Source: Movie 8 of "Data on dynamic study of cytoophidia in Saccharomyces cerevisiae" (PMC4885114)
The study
Cytoophidia are filamentous structures formed by metabolic enzymes. The authors film living budding yeast in which one of six filament-forming proteins is fused to GFP, track the cytoophidia and analyse their motion from the trajectories.

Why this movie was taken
It is a tracking example for one cytoophidium of Glt1p (glutamate synthase). The strain comes from the yeast GFP collection; stationary-stage cells were diluted in PBS and imaged alive at room temperature on a laser-scanning confocal microscope (63X). Single panel, closely cropped. Greyscale is Glt1p-GFP fluorescence; the bright object is the cytoophidium. The thin coloured line (red in the last frame) is the trajectory drawn by the ImageJ plugin Particle Tracker, not a fluorescent marker. Recorded at 1.29 s per frame, then thinned; the clock and frame count suggest about 10.3 s between distinct frames. Printed clock 0 to 598.56 s. Scale bar 1 µm; stated pixel size 0.162 µm.

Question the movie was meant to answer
How does this Glt1p cytoophidium move, if at all, within the living cell over about 10 min?

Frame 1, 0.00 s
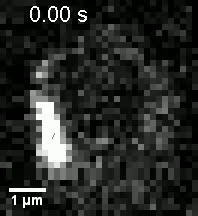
This budding yeast cell has gathered much of its Glt1p into one compact cytoophidium. Glt1p is the NADH-dependent glutamate synthase, which makes two glutamates from glutamine and 2-oxoglutarate, linking nitrogen assimilation to central carbon metabolism. The cell comes from a stationary culture and now sits in PBS without nutrients. In other work, starved yeast acidify and Glt1 is among the enzymes that then form filaments (PMC4011332). With other tags, Glt1 filaments were rarer, appeared independent of starvation and favoured non-quiescent cells (PMC11751279), so the trigger here is not settled. Filaments store inactive glutamine synthetase, but this movie does not test that for Glt1p.

At time zero the cytoophidium is already assembled, a rod just under 2 µm long lying along one side of the cell. Its apparent half-micrometre width is set by optical blur and saturation, so it cannot be read as true thickness. Faint Glt1p-GFP remains in a band of cytoplasm that outlines a cell roughly 4 µm across. The round, dimmer interior is probably the large vacuole of a stationary cell, and the rod lies along its flank, in the narrow cytoplasm next to the cortex.

The experiment asks whether this rod is anchored, jiggles within a confined space, diffuses freely or is carried in one direction. The trajectory has barely begun, so none of these is yet favoured.

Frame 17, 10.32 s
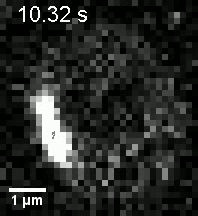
Over these first ten seconds the Glt1p cytoophidium stays in place beside the cortex and only jitters. Its trajectory, built from positions 1.29 s apart, has doubled back into a knot about 0.2 µm across, roughly one camera pixel, with almost no net displacement. The end that leans toward the cell interior may have swung slightly further inward, but by no more than about a pixel, so a real rotation is not established.

By a rough estimate, a rod this long would diffuse about a micrometre in ten seconds even in fluid ten times as viscous as water. Something is therefore probably holding it back: a crowded, stiffened starved cytoplasm, squeezing between vacuole and cortex, or a physical tether. The frames cannot separate these, and localisation error may account for some of the jitter. Steady transport at even 0.1 µm per second would have carried it about a micrometre, so nothing of that kind occurred here.

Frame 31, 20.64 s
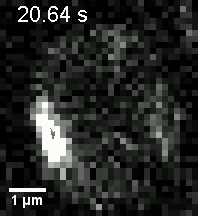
The Glt1p cytoophidium is still held in its place beside the cortex. In this interval its tracked centre made one excursion of about 0.1 µm beyond the earlier knot, roughly along the rod's own length, and then came back. The trajectory now spans nearly 0.3 µm, yet after 20 s the net displacement is close to zero. A reversal like this fits a rod rattling in a confined space or on a loose tether better than a motor carrying it.

Sliding lengthwise is probably the easiest movement for a rod lying between vacuole and cortex, since drag is lower along its axis. However, the outer end dimmed and narrowed, and uneven end brightness alone can shift a measured centre along the rod. That dimming is more likely a slight tilt out of the confocal plane, or noise, than filament disassembly. The inward-leaning end has drawn back by about a pixel, so the possible swing noted earlier did not persist.

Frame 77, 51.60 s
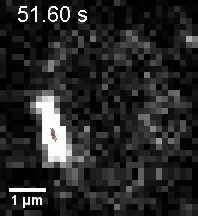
The Glt1p cytoophidium is still caged beside the cortex. For the first twenty seconds of this interval its centre only retraced the existing knot. It then made one excursion of about 0.1 µm toward the inward-leaning end and returned, leaving almost no net displacement since 20.64 s. The trajectory now spans nearly 0.4 µm along the rod but only about half that across it. Revisiting the same ground fits confinement, with stiff cytoplasm, the vacuole and cortex, or a tether still possible causes. The lengthwise bias suggests sliding, although centre-finding is also least precise along a rod.

The outer end stayed dim and the rod looked shorter and stubbier until about 41 s, then that end brightened and the full 1.8 µm length returned. Such quick recovery argues against disassembly and regrowth and favours the earlier reading of tilt through the focal plane, or noise. The assembled filament probably rocks slightly in place.

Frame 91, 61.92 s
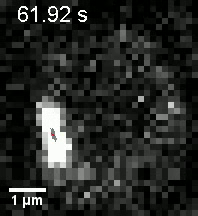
The Glt1p cytoophidium stays caged, and after a minute it is still exploring the same small patch beside the cortex. Its centre added no new territory in these ten seconds. The track only filled in the gaps around its inward end, so the rod went back to ground it reached in the last excursion.

The outer end has dimmed again by a pixel or two, while the inward-leaning end has gained a faint extra pixel. A slide of about 0.1 µm toward the inward end would explain both changes and matches where the track thickened. The outer end lost more than the inward end gained, so a slight tilt out of focus or noise probably contributes too. This is the second time that end has faded, which fits reversible rocking better than loss of subunits.

With the span still near 0.4 µm, confinement looks more likely than slow free diffusion, but one minute is too short to exclude gradual drift or a slowly rearranging cage.

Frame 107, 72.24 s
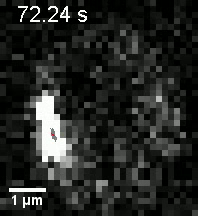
The Glt1p cytoophidium has slid back toward its outer end, undoing the small inward displacement suggested in the previous interval. The outer end advanced by 0.15 to 0.3 µm while the inward-leaning end drew back by up to 0.2 µm. The rod also sits slightly closer to the cortex. This shift in the same direction at both ends supports back-and-forth sliding better than dimming at one end did, although part of it is no larger than the jitter from second to second. The outer end gained more than the inner end lost, so some tilt back into focus, or noise, probably adds to it. Much of the length has returned for a second time, which again argues against subunit loss.

The trajectory filled in slightly on its inward half but did not lengthen, so the centre remains within the same patch of nearly 0.4 µm. A cage or elastic tether would both return the rod like this. The cell outline holds still to within about 0.05 µm in the wider recording when averaged over half a minute, so slow movement of the whole cell is not the cause.

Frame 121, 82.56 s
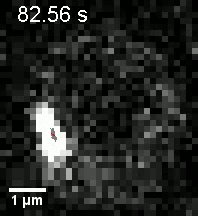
The Glt1p cytoophidium remains caged beside the cortex, rocking rather than travelling. Its outer end has faded again by two to three pixels, so the rod looks about 1.5 µm long. The inward-leaning end has kept its reach, and the neighbouring flank has moved up to a pixel toward the cell interior. A small inward slide or swing could explain part of this, but the outer end lost more than the inner end gained. The outer end has probably also tilted out of the focal plane; noise could add to this.

This is the third such fading, and the previous two recovered within tens of seconds, so subunit loss remains the less likely explanation. The trajectory thickened slightly near its middle without lengthening, so the centre has still covered only about 0.4 µm after 80 s. The outer end may therefore be freer than the rest, as expected if the rod is held nearer its inner end, but fluctuating focus could mimic that.

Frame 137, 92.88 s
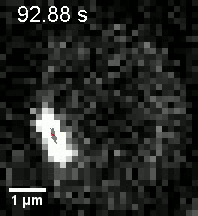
The tracked centre of the Glt1p cytoophidium has entered new ground for the first time in about 40 s, shifting toward the rod's inward-leaning end. The trajectory gained a thin spur of about 0.06 µm beyond that end, stretching its span from about 0.4 to nearly 0.5 µm. The rod itself shows where this came from: its outer end drew back by about 0.15 µm, while the inward-leaning end stayed at nearly the same reach.

A slide should have moved both ends, so at least part of the centre's shift probably reflects the outer end tipping out of focus or fading, which moves the measured centre inward without moving the filament. This keeps alive the earlier suggestion that the outer end is the freer one, as it would be if the rod were held nearer its inner end. The outer end has not yet recovered, and the rod is roughly 1.5 µm long. Lasting subunit loss is not evident, since earlier fadings reversed. One small spur cannot distinguish slow drift from a rarer excursion.

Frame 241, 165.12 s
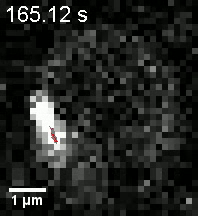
The Glt1p cytoophidium has made its largest excursion so far, toward its outer end, after about 50 s of resting slightly inward and rocking within old ground. During that rest the rod stayed near 1.3 to 1.5 µm long and the track only thickened in its inward half. Between 144 and 165 s the outer end advanced two to three pixels (0.3 to 0.5 µm) along the cortex, while the inward-leaning half narrowed and dimmed to a faint tail.

Sliding could move both ends this way, but the lingering tail suggests that the filament also tilted, bringing its outer end into focus and its inner end out. The outer end's return again argues against lasting subunit loss there. The track gained only a thin spur of about 0.06 µm beyond its outer limit, for a span just above 0.5 µm. Because this spur lies opposite the previous one, steady inward drift is now unlikely. A loose or slowly yielding cage, or a slack tether, fits better, with rare larger jumps between rests.

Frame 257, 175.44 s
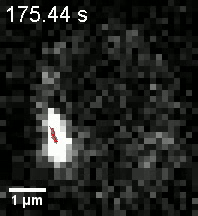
The Glt1p cytoophidium has undone its largest excursion within about ten seconds and is back in its usual place beside the cortex. Its outer end drew back about two pixels (0.3 µm) and moved a similar distance away from the cortex. Over the same interval, the faint tail at the inward-leaning end filled in to a broad, bright end two to three pixels further along. Both ends moved the same way, so the filament probably slid inward. The tail's quick recovery also suggests that it tilted back into focus, and makes real subunit loss from that end unlikely.

The trajectory thickened slightly toward its outer end but did not lengthen, keeping its span just above 0.5 µm. If the cage had yielded, the rod might have settled in the new position. Its return instead favours stable confinement, or a slack or elastic tether, although chance motion within a loose cage could bring it back as well.

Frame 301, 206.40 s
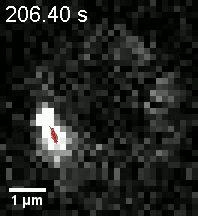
The Glt1p cytoophidium has swung its outer end back toward the cortex while staying caged. That end moved about 0.15 µm closer over 20 to 30 s and stayed there, while its inner half kept about the same distance from the cortex. The rod turned by only about six degrees to do this. Its orientation also jitters by several degrees from second to second, so what makes this the clearest rotation so far is that the new tilt persists for tens of seconds rather than its size.

The inward-leaning end drew back by about 0.1 µm, leaving a faint tail much as in the earlier outward excursion. It probably tipped out of focus or slid slightly outward, and the tracked centre moved outward by a similar amount. Earlier recoveries make subunit loss less likely.

The trajectory thickened sideways in its inward half, but its span stayed just above 0.5 µm. The return noted at 175 s was therefore brief, and the rod seems to pivot slowly between similar orientations. Loose confinement or a flexible tether would both allow that.

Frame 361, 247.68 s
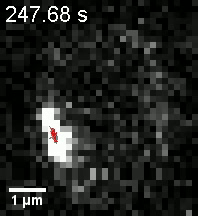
The Glt1p cytoophidium held its pose, with the outer end swung toward the cortex and the inner end a faint tail, until about 227 s, then relaxed within 20 s. Its outer end first moved about a pixel away from the cortex. In the last ten seconds the tail brightened into a broad end, extending the saturated part by about two pixels and restoring most of the length. Because the outer tip hardly drew back along the rod, tilting back into focus explains this better than sliding. Such rapid refilling again argues against subunit loss, although the tail had lasted at least 30 s.

By 217 s the trajectory had gained a spur of roughly 0.1 µm toward the cortex, its clearest sideways excursion, and the centre did not stay there. The lengthwise span remains just above 0.5 µm after four minutes. The cage or tether therefore probably gives a little sideways too, while still preventing net travel.

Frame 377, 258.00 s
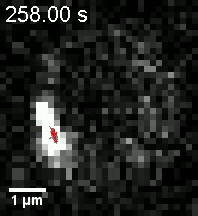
The Glt1p cytoophidium has shifted slightly toward the cortex while staying in its usual place. The centre moved about 0.05 µm that way, but it hardly moved along the rod. In this one frame both ends of the brightest part sit a little further toward the outer side. Over the surrounding ten seconds, however, the outer end gained only about 0.05 µm while the inward-leaning end reached about 0.1 µm further the other way. The rod therefore lengthened slightly, to about 1.7 µm, rather than sliding outward. A filament lying flatter in the focal plane would do this, and it continues the refilling of the inner end seen at 247 s, although a dim, diffuse fringe remains beyond it.

The apparent outward step is no larger than the rod's jitter from second to second, so it should not be read as an event. The trajectory gained no visible new ground, and its span remains just above 0.5 µm. This continues to favour loose confinement or a slack tether over transport. Slow movement of the whole cell contributes little, because its outline stays put to within about 0.05 µm in the wider recording.

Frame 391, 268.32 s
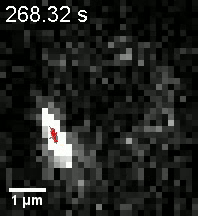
The Glt1p cytoophidium has slid toward its inward-leaning end and slightly away from the cortex within about ten seconds. Its centre moved inward by about 0.15 µm. The outer end drew back by a similar amount and thinned to a narrow tip, while the inner end advanced by a little under 0.1 µm and shifted toward the cell interior. Movement in the same direction at both ends fits sliding, and the rod also turned by a few degrees. Because the outer end lost more than the inner end gained, the rod looks slightly shorter, about 1.6 µm, which suggests a little tilt out of focus at the outer tip. The inner end has kept its brightness, which again makes subunit loss there unlikely.

The trajectory shows no visible new ground, so the centre moved within its span of just above 0.5 µm. The rod is still moving between familiar poses without net travel, as expected for loose confinement or a slack tether.

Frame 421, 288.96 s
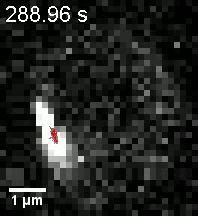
The Glt1p cytoophidium has extended outward and toward the cortex again, reversing the shift it made before 268 s. Over 20 s its outer end advanced by about 0.2 µm and moved about 0.06 µm closer to the cortex, and the centre followed outward by about 0.1 µm. The inward-leaning end did not draw back to match: it reached slightly further at 279 s and was then back where it started, behind a dim tail. The rod therefore lengthened, from about 1.6 to nearly 1.8 µm.

A pure slide would have kept its length, so the outer part has probably tilted back into focus, with some sliding possible as well. The recovery of that end within 20 s argues against subunit loss there. Outward and cortexward shifts have often come together, probably because the outer end is the one that leans against the cortex when it is in view. The trajectory gained no clear new ground, with its span still just above 0.5 µm. After nearly five minutes, repeated reversals still favour confinement or a slack tether over transport.

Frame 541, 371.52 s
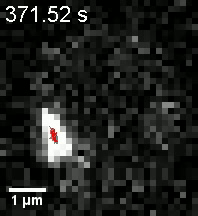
The Glt1p cytoophidium has kept rocking between familiar poses without travelling, now over more than six minutes. By 299 s its outer end had drawn inward by about 0.15 µm, and by 310 s it had returned, carrying the centre outward by a similar distance. The inner half then dimmed, as in earlier tilts out of focus. By 341 s that half had refilled, and the rod again measured about 1.75 µm, close to though not quite its starting length, so large lasting subunit loss is unlikely.

The outer end then fell back by about 0.1 µm by 351 s while the inner end held its reach, so tilt probably accounts for more of this shortening than sliding. Outward extension again tended to bring the outer end closer to the cortex. Slow whole-cell movement adds little, since the cell outline stays within about 0.05 µm in the wider recording.

The trajectory only filled in, its span still just above 0.5 µm. Without new extremes for minutes, a stable cage or tether looks likelier than a slowly yielding one. The broad inner end could be blur or slight tilt, and does not establish splaying or bending.

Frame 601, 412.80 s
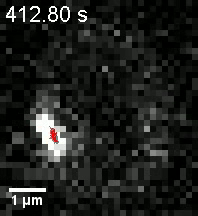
The Glt1p cytoophidium drew in its outer end for about half a minute and then let it out again, still caged near seven minutes. Between about 382 and 402 s that end lay some 0.2 µm short of its earlier reach and slightly away from the cortex, while the inner end held its place. Tilt out of focus therefore probably explains the shortening better than sliding. By 413 s the outer end had regained about 0.13 µm and moved closer to the cortex by under 0.1 µm, and the centre shifted back outward by about 0.1 µm. Its orientation changed by only about three degrees, within its usual jitter, so a pivot is not established.

The broad inner end has also slimmed, leaving a slender oblique rod. Because the width changed within tens of seconds, blur or tilt remains likelier than splayed filaments. The saturated part is now only about 1.1 to 1.2 µm long. The rod has lost about a quarter of its fluorescence since the start, as have other Glt1p rods in the same field, so photobleaching explains much of the shrinking bright core without subunit loss. The trajectory shows no clear new ground, so loose confinement or a tether still fits.

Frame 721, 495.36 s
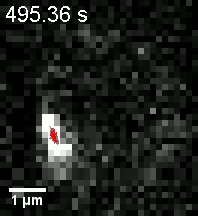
The Glt1p cytoophidium kept jiggling in its patch beside the cortex, now past eight minutes, and settled slightly inward toward the end of this interval. Between 423 and 454 s its outer end extended to nearly its earlier reach and held there, and its orientation and distance from the cortex stayed steady apart from second-to-second jitter, so no pivot is resolved. By 485 to 495 s the outer end had drawn in by about 0.2 µm and the centre had moved inward by about 0.1 µm. The inner end reached up to about 0.1 µm further. Sliding can account for part of this shift, with tilt out of focus at the outer end for the rest.

The saturated part remains roughly 1.0 to 1.4 µm long. A dim tail extends about half a micrometre beyond the inner end; if it is defocused filament, the total is near the original length, supporting tilt and bleaching over subunit loss. The trajectory gained a trace of new ground, about 0.03 µm at its inward limit, after minutes without lengthwise growth. That is too little to signal drift, so confinement or a slack tether still fits best.

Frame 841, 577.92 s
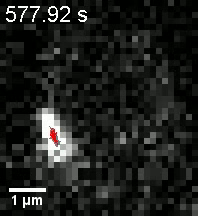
The Glt1p cytoophidium made its furthest inward excursion, then slid back, still caged after more than nine and a half minutes. The centre crept inward from about 516 s and reached its innermost point near 534 s. The inner end was longest at 537 to 547 s, about 0.2 µm beyond its earlier reach, while the outer end stayed drawn in. By 526 s the trajectory had gained about 0.05 µm at its inward limit, and a tiny spur toward the cell interior followed by 547 s, bringing its span to nearly 0.6 µm. Sliding, with some tilt into focus, would explain these changes.

By 578 s the outer tip had regained about 0.2 µm and the inner end had drawn back as far, with the centre 0.15 to 0.2 µm back outward. Both ends moved the same way, so this is one of the better supported slides in the movie. The inner half was patchy again, probably through tilt or noise.

The overall length stayed near 1.5 to 1.6 µm while the rod shifted, so subunit loss does not explain the movement. This new extreme slightly weakens my earlier preference for a fixed cage. Rare larger excursions inside a loose or slightly yielding cage, or on a slack tether, remain more likely than transport.

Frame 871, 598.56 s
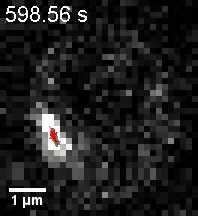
The Glt1p cytoophidium ends the ten minutes still caged beside the cortex, with a small pivot as its last movement. By 588 s the patchy inner half had evened out, while the outer end had drawn in by about 0.1 µm. By 598 s the inner half had swung by some 0.06 µm toward the cell interior while the outer half moved slightly toward the cortex. Opposite shifts at the two ends fit a rotation, here of about seven degrees. The rod has wavered by nearly as much several times in the last two minutes, so this is one more wobble rather than a new behaviour. The trajectory gained no visible new ground.

The saturated part is back to about 1.2 µm with a dim fringe at its inner end. The rod has lost roughly a quarter of its fluorescence, no more than other Glt1p rods in the field or this cell's faint cytoplasmic pool, so photobleaching explains the fading; tilt probably adds to the shortening.

Over the whole movie, this rod slid and rocked within nearly 0.6 µm, with repeated reversals and no sustained transport. Loose confinement or a slack tether would explain that, and one track cannot separate them. The cell itself stayed in place to within about 0.05 µm.

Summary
This cell from a stationary culture keeps much of its glutamate synthase, Glt1p, in one cytoophidium lying between the cortex and a round, dim compartment that is probably the vacuole, with a dimmer Glt1p-GFP pool in the peripheral cytoplasm. At 0 s the rod is already assembled and just under 2 µm long, so the movie shows maintenance and motion, not assembly. During the first minute its centre stays within roughly 0.4 µm, repeatedly doubling back. It rests slightly inward from about 93 to 144 s, moves outward by about 0.2 µm by 155 to 165 s, and returns by 175 s. It swings its outer end toward the cortex by about six degrees by 206 s, moves inward and back between 258 and 289 s, and makes its furthest inward excursion near 534 s. At 598.56 s the rod is in the same patch, and its track spans nearly 0.6 µm. The rod appears shorter at the end, about 1.4 to 1.5 µm even after allowing for fading, with most of the loss at its outer end; that end extended again several times, which favours tilt over subunit loss. Its fluorescence falls by about a quarter, as in other Glt1p rods in the field, so the fading is mostly photobleaching. Crowded cytoplasm, squeezing between cortex and vacuole, or a tether could each hold the rod.

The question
The Glt1p cytoophidium moves, but locally: it jitters, slides back and forth and occasionally turns by several degrees, without sustained transport. Its accumulated trajectory is already compact at 72.24 s, gains small spurs by 92.88 s, 165.12 s and 217 s, then hardly grows until a last inward extension by 526 to 547 s. The centre's mean squared displacement levels off within about a minute, as expected for confinement, with only a slight inward bias later that the fading outer end may produce. The cell outline stays within about 0.05 µm, so this is not slow drift of the cell. By contrast, another Glt1p cytoophidium in the same study (Movie 7) ranges over nearly 2 µm in under 40 s, so Glt1p cytoophidia are not all held. The movie answers clearly that this rod did not travel across the cell in ten minutes. It answers only partly how the rod moves, because changes at its ends over ten seconds are little larger than its jitter over one second, tilt can mimic sliding, and the cause of confinement is unseen. One rod cannot represent all Glt1p cytoophidia.

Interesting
First, the rod's centre wanders further along its axis than across it. Lengthwise position is still correlated after ten seconds, whereas sideways position is not, so the lengthwise wandering is more than localisation noise. Cortex and vacuole may form a channel that guides it; in other work the vacuole swells and the cell shrinks on glucose starvation (PMC4811765). I am fairly sure of the bias, less of the cause, since fading at one end also shifts the measured centre. Tracking in 3D with cortex and vacuole markers, and fixed cells as a localisation control, would test this.

Second, the rod reverses repeatedly yet stays beside one stretch of cortex. This could mean an elastic tether or passive caging; I cannot choose. Starved yeast cytoplasm can become solid-like (PMC4850707), but the fast cytoophidium in Movie 7 suggests that stiffening alone does not arrest every one. Its smaller size or a roomier cell could explain the difference. Comparing long and short rods, refeeding or controlling cytosolic pH would test stiffness and crowding. Disrupting the cytoskeleton would test tethers, although actin filaments may already be lost on starvation (PMC4811765).

Third, the outer end shortens and recovers repeatedly while the inner end varies about half as much. The rod may be held nearer its inner end, with the outer end tipping in and out of focus, or subunits might exchange there. Confidence in exchange is low. Unsaturated z-stacks of total intensity would separate tilt from loss, and FRAP would measure exchange.

